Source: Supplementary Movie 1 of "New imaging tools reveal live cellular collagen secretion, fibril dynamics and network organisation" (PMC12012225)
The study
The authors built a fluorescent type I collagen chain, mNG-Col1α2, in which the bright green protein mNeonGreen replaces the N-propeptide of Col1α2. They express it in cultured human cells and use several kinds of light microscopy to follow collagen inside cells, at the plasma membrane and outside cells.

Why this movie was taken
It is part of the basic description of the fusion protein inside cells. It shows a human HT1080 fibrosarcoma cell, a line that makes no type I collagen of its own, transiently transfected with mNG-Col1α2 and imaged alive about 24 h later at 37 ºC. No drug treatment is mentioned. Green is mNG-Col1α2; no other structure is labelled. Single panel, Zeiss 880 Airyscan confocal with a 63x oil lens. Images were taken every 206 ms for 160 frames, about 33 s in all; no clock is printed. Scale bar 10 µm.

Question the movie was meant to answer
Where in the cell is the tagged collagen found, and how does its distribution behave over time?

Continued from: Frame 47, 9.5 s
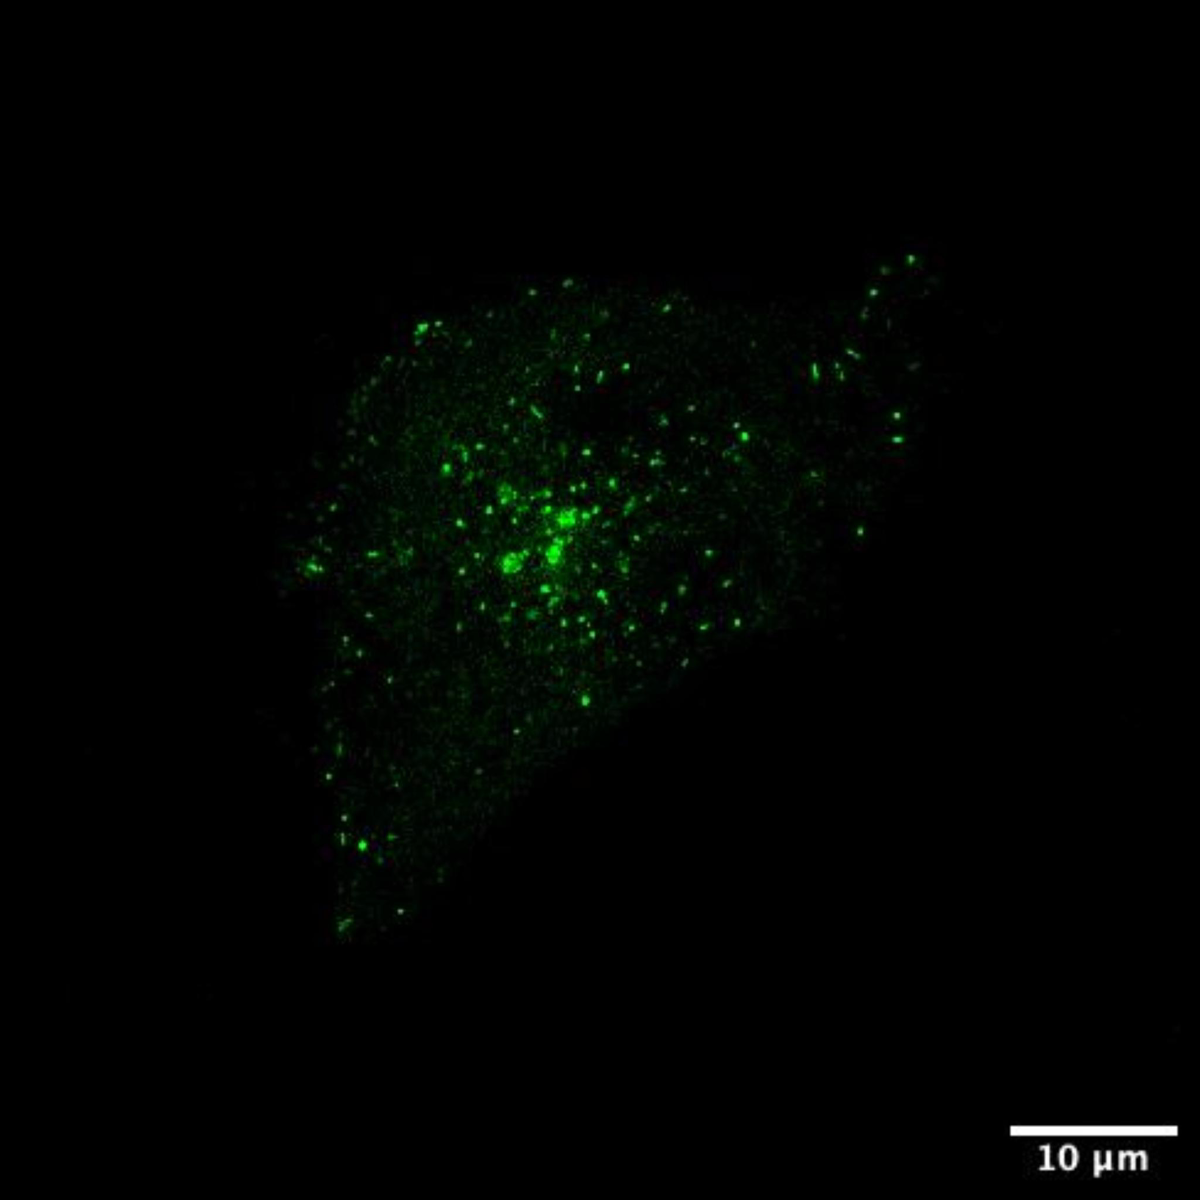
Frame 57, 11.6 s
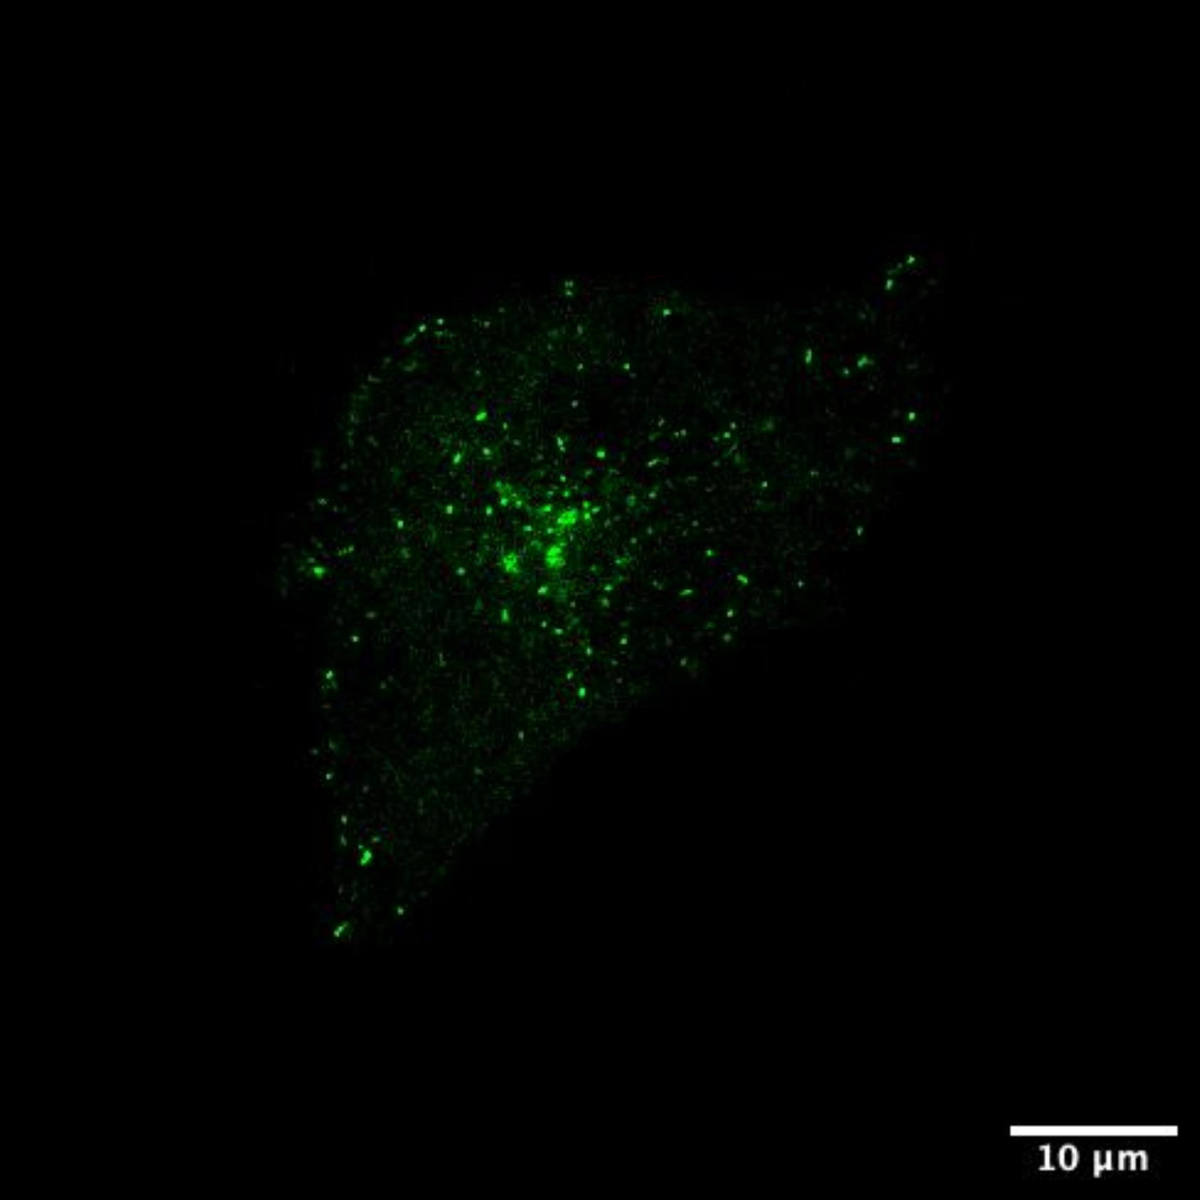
The cell sends most of its moving mNG-Col1α2 outward, roughly two runs for each inward one, yet also draws some carriers back. Above the central cluster, a rod-like carrier about 1 µm long travels roughly 2.3 µm toward it at about 1 µm/s, its long axis aligned with its path. That fits a tubular carrier or stretched vesicle pulled along a microtubule, probably by dynein. The bright punctum that had been creeping toward the concave edge also backs up by about 1 µm, so one vesicle can switch direction.

In the far lobe's second pair, one punctum runs about 0.9 µm toward the margin, mostly within half a second or so, then pauses while its partner stays fixed, so the motion is specific to that vesicle. The signal gathered at the upper margin stretches out again along the edge, favouring temporary crowding over fusion.

In the lower extension, another punctum appears, probably from a different focal plane, and closes on the bright one, which shifts about 0.7 µm toward the tip. They end in one elongated signal; contact or fusion remains unresolved. The central bodies stay anchored, without clear budding.

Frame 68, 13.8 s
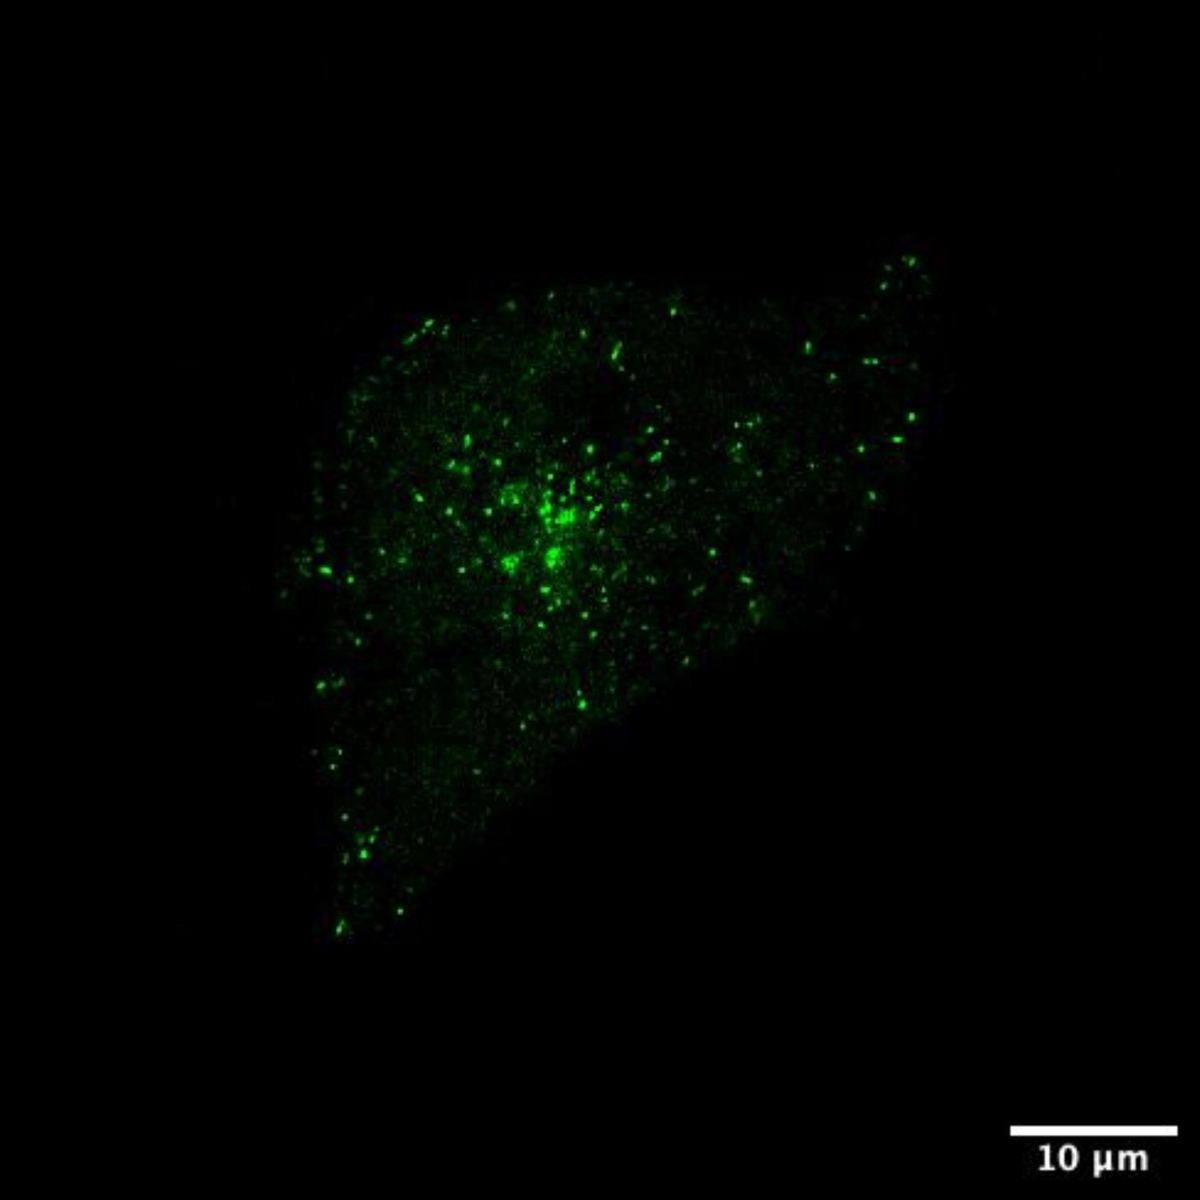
The cell now balances inward and outward traffic of mNG-Col1α2, and several carriers converge on its central hub. The rod-like carrier seen approaching earlier slips past a neighbouring punctum and continues inward, nearly 3 µm in a little over 2 s. At 13.8 s it is still a distinct rod about 1.5 µm from the uppermost central body, so docking and fusion are not shown. A punctum follows it from above, running about 3 µm in 1.2 s (roughly 2.4 µm/s) before slowing among the puncta there. Two arrivals along nearly the same route fit dynein transport toward microtubule minus ends near the hub.

Below the upper margin, a second elongated carrier, a little over 1 µm long, comes into view and advances inward at roughly 0.7 µm/s.

The punctum near the concave edge, which had backed up, moves out again by about 0.8 µm, mostly in the first second, then stops. In the lower extension, the joined signal resolves into a compact punctum with dimmer ones about 1 µm away, favouring contact over fusion. The central bodies remain anchored, with no resolved budding or secretion.

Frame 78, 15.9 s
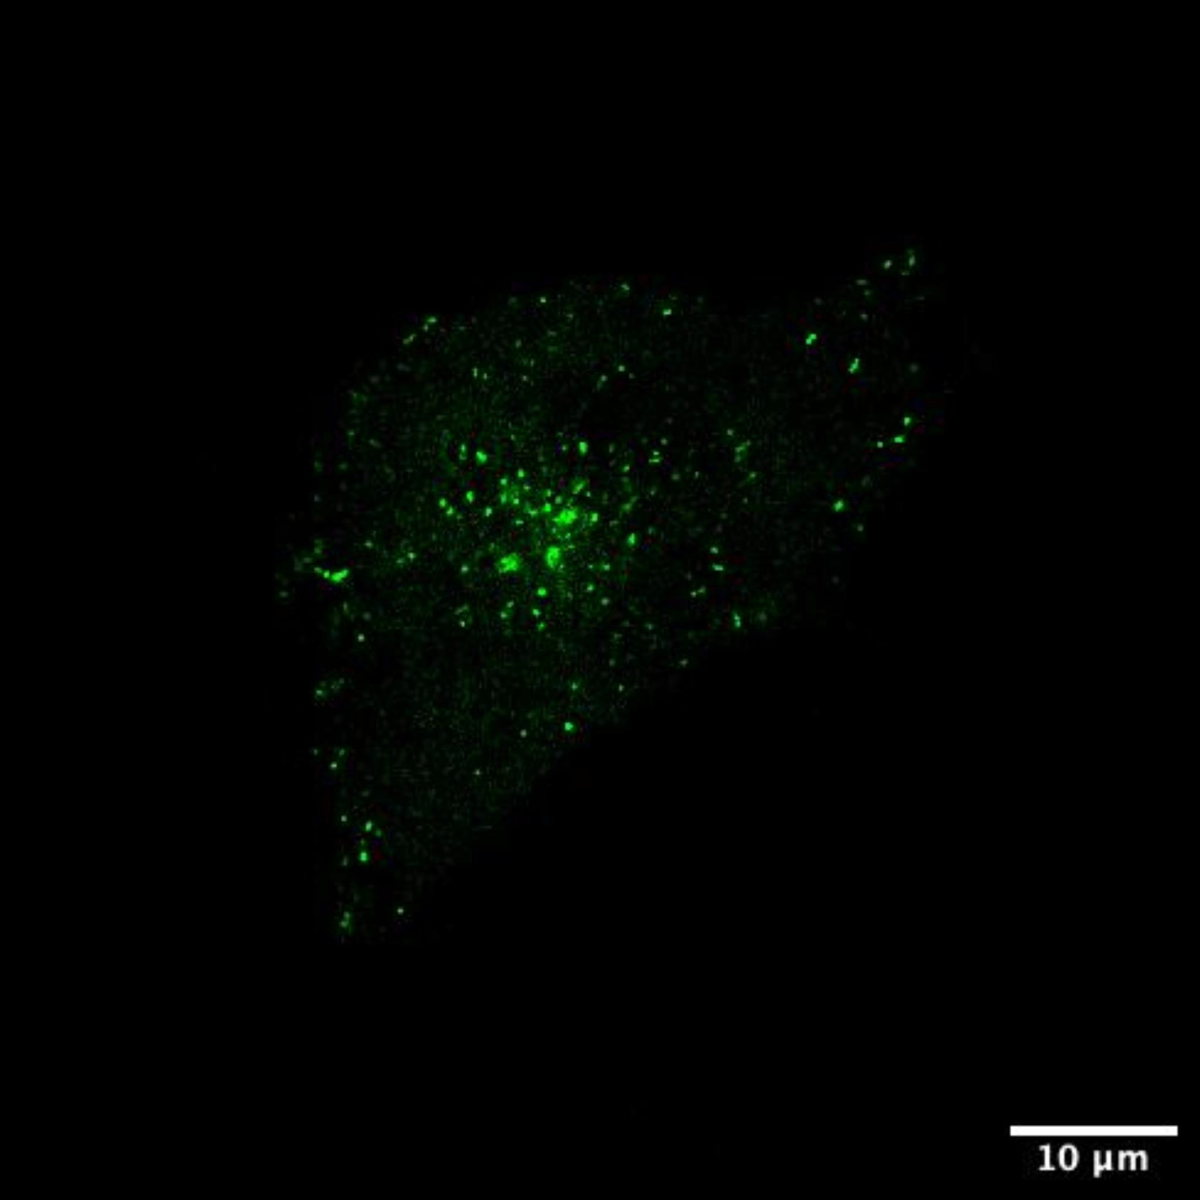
The cell keeps pulling mNG-Col1α2 carriers inward from its upper margin, while stalled vesicles elsewhere start moving again. The elongated carrier there covers about 1.5 µm in the first second, pauses for roughly half a second beside a faint, stationary punctum, then advances again past it. This run, pause and run fits intermittent motor transport, probably by dynein. The carrier tilts and dims on the way, so it may be changing tracks or leaving focus.

Near the concave edge, the bright punctum that had seemed to stop travels another 1.5 µm or so at about 0.7 µm/s, toward the lower extension and the edge, so the earlier stop was a pause rather than stable docking.

On the side opposite the far lobe, a punctum at the margin moves about 1 µm inward in roughly a second and meets a neighbour; their joined signal then stretches along the path. Fusion, contact or a shared track could explain this. The three central bodies stay anchored, with no resolved budding or secretion.

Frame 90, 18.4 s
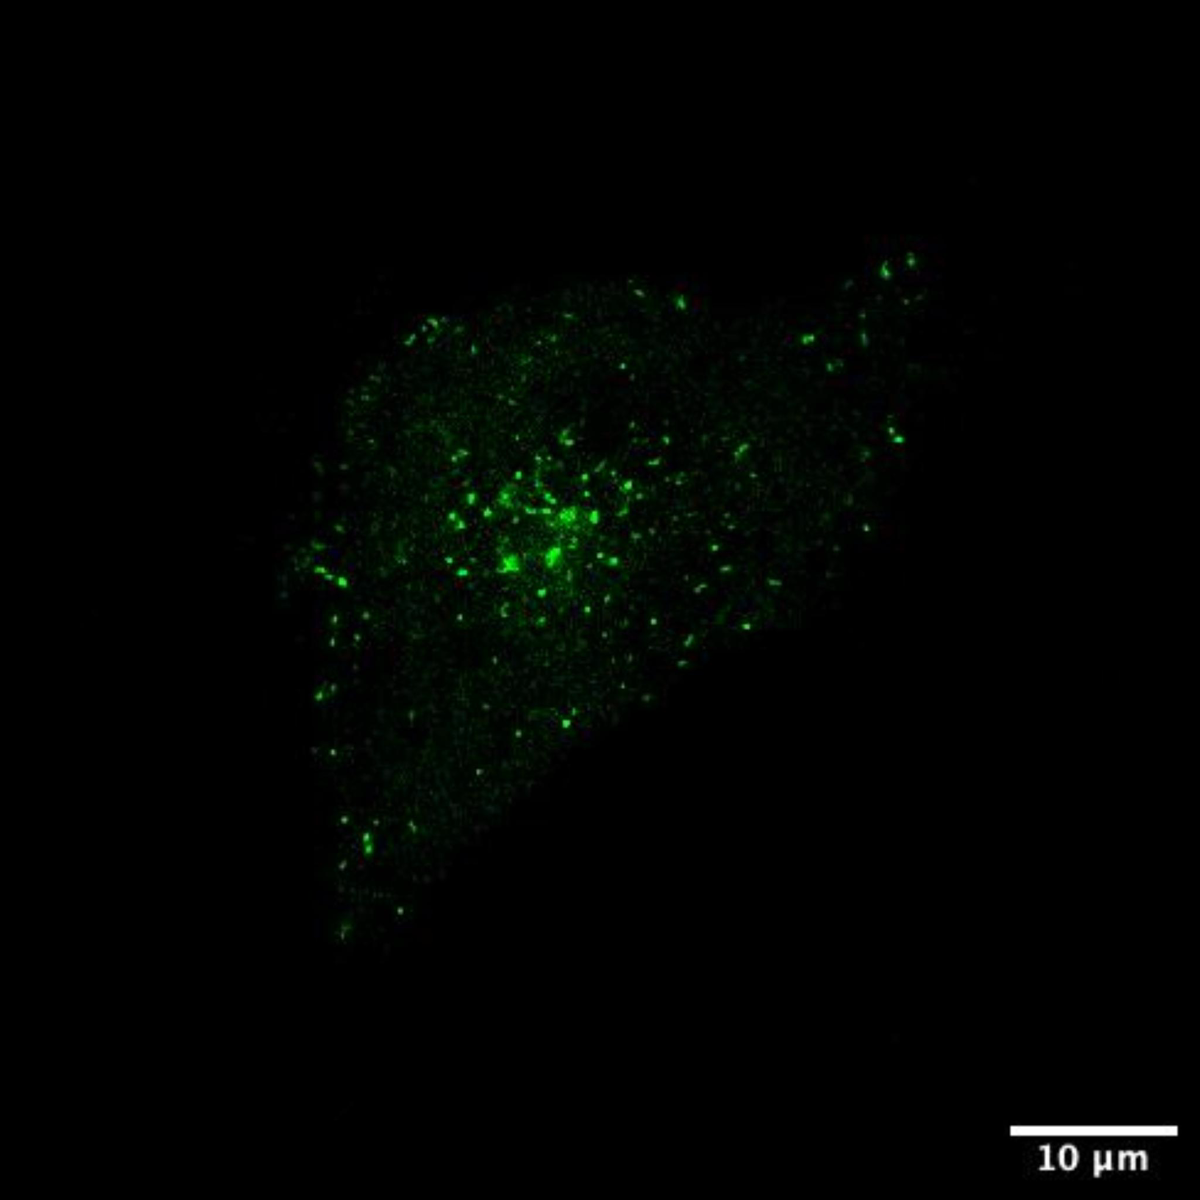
The cell delivers some mNG-Col1α2 toward its centre while twice as many runs now lead outward. The elongated carrier below the upper margin lingers briefly, then keeps going, and by 18.4 s it has travelled about 4 µm in all and lies against a bright punctum above the cluster. It can be followed in every frame, so this is one dynein-like inward run; contact with the punctum is clear, docking is not.

Other carriers cover similar distances on radiating paths toward the far lobe: one goes about 3 µm outward and another about 3.5 µm inward, at 1.3–1.4 µm/s. Along the upper margin a faint carrier runs more than 3 µm toward the far lobe's tip at about 2.3 µm/s.

At the margin opposite the far lobe, the joined signal first compacts, then resolves after about 17.5 s into a short row of puncta, so the earlier meeting was probably contact or crowding rather than lasting fusion. Two puncta in the lower extension draw from nearly 2 µm apart to under 1 µm but remain distinct. The central bodies remain anchored, with no resolved budding or secretion.

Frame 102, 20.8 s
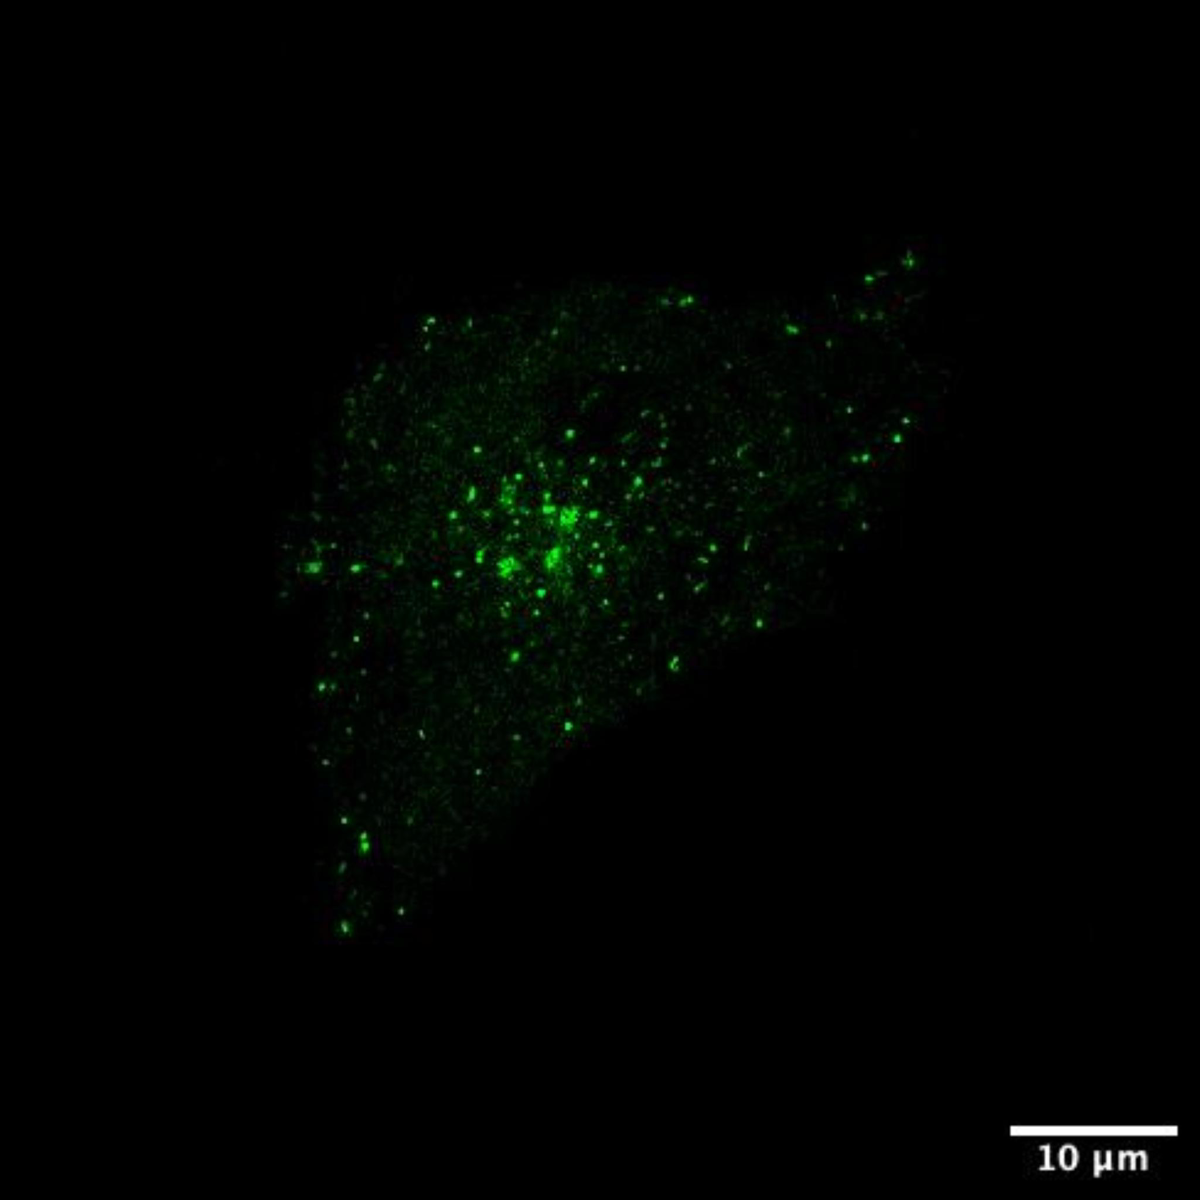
The cell sends mNG-Col1α2 outward in more than twice as many runs as inward. On fanned-out paths from the cluster toward the far lobe, several puncta advance 1–2.4 µm in about 2 s, and on the cluster's other side one covers about 3.3 µm outward, fitting kinesin transport on a radial microtubule array.

Above the cluster, the elongated carrier that came inward brightens against the compact punctum there, bends with it into an L shape by 19.0 s, then parts from it at 19.6 s. The rod moves slightly farther in and fades, while the punctum barely moves. The two met and separated without lasting fusion; whether they exchanged cargo is unknown.

Near the concave edge, a short elongated carrier arriving from the far-lobe side covers another 1.5 µm or so in about 0.8 s, reaches a fainter neighbour at the margin, then stays there. Its signal persists, so no secretion is shown. At the far lobe's tip, one member of a pair sits still until about 20 s, then runs inward by roughly 1.2 µm. At the opposite margin, one punctum from the short row heads inward. Below the cluster a bright punctum appears abruptly, probably from another focal plane, and creeps outward.

